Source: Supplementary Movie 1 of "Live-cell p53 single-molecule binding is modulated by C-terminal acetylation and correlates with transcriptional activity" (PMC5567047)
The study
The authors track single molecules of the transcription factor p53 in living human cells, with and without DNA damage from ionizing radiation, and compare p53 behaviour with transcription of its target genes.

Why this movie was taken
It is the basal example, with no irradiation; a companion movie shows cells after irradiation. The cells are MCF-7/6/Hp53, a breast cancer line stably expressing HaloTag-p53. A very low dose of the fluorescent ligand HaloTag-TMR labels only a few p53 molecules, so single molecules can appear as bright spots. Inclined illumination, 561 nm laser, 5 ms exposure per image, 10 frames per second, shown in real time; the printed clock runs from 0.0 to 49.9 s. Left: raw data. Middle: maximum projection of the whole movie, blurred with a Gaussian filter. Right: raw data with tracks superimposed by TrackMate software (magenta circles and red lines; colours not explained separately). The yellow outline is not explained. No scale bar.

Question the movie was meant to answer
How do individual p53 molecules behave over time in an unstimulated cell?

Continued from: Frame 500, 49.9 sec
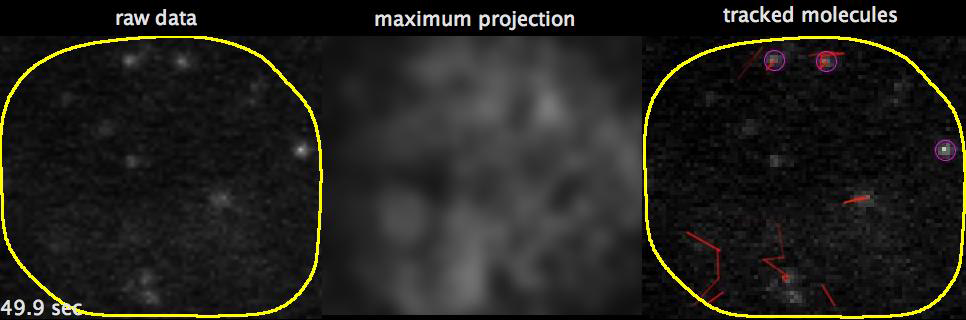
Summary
P53 searches the nucleus by diffusing and repeatedly touching chromatin, and stays longer where it binds well. Sparse TMR labelling reveals a few copies of a larger pool, so changing spot numbers reflect visibility more than abundance. For most of the movie labelled p53 roams, with long steps broken by pauses of tenths of a second, such as one near the lower left at 8.2–8.6 s. Stops of a second or more are rare at first: about 1.0 s near the centre (6.7–7.7 s), 1.2 s on the left (24.2–25.4 s) and 2.0 s at the lower left (30.9–32.9 s). Longer ones follow: 4.1 s right of centre (36.2–40.3 s), 2.9 s near the top (41.1–44.0 s) and at least 3.0 s right of centre again (46.9 s to the end). Left of centre, p53 occupies one small area for 6.4 s (36.6–43.0 s), partly out of focus and possibly as more than one molecule. Nearby molecules came and went, so groups such as that at 38.5 s look like chance meetings. A few events in one cell do not show that binding increased with time.

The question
This movie answers the question partly. In this unstimulated cell, individual p53 molecules are mostly mobile, pause briefly, and occasionally stay near one place for about two to four seconds or more. Mobility is clearest in long displacements (4.8, 34.4 and 44.4 s). Likely chromatin binding is clearest from 36.2 to 40.3 s, when one compact spot shows almost no movement while its neighbours carry long, bent trails. In U2OS-derived cells, untreated p53 likewise shows a chromatin-bound and two diffusing populations, and mutating its DNA-contact residues shrinks the bound one (PMC10575952). The fastest p53 there would probably be blurred or lost between images here, so the tracks favour slower molecules. The stays are minimum values for dye-visible occupancy: several end within one image, which fits bleaching or release, one is cut off by the end of the movie, and replacement remains possible. One cell cannot give a bound fraction. The movie cannot identify target genes or show how irradiation changes p53.

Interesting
First, p53 recurs in some areas for limited times: the upper right in about half the images from 10 to 15 s but not from 20 to 35 s, and the right edge repeatedly from 15 to 45 s. In U2OS-derived cells, slower p53 explores chromatin-dense regions more compactly (PMC10575952), so local retention is plausible, but confinement at the border or chance could suffice. Confidence is low; longer recordings with a chromatin marker, tested against randomised positions, would help.

Second, p53 appears to switch between long steps and confinement, as near the top at 41.1 s and near the centre at 44.4 s. This could be capture from diffusion and release, or slow sliding and crowding. I am moderately sure of the switching, less of its cause; faster imaging of wild-type and DNA-binding mutant p53, with immobile HaloTag-histone as a control, could distinguish these. The left-of-centre p53 also suggests that a held molecule can pass out of focus, so lost tracks may understate residence.

Third, a few p53 spots are two to three times as bright as a typical compact one (18.6 and 31.2 s). They could be tetramers carrying several dyes, but a similar doubling occurs when separate molecules overlap (about 38.8 s), and better focus could contribute. Confidence is low; counting bleaching steps, two-colour labelling and a tetramerization mutant would test this.

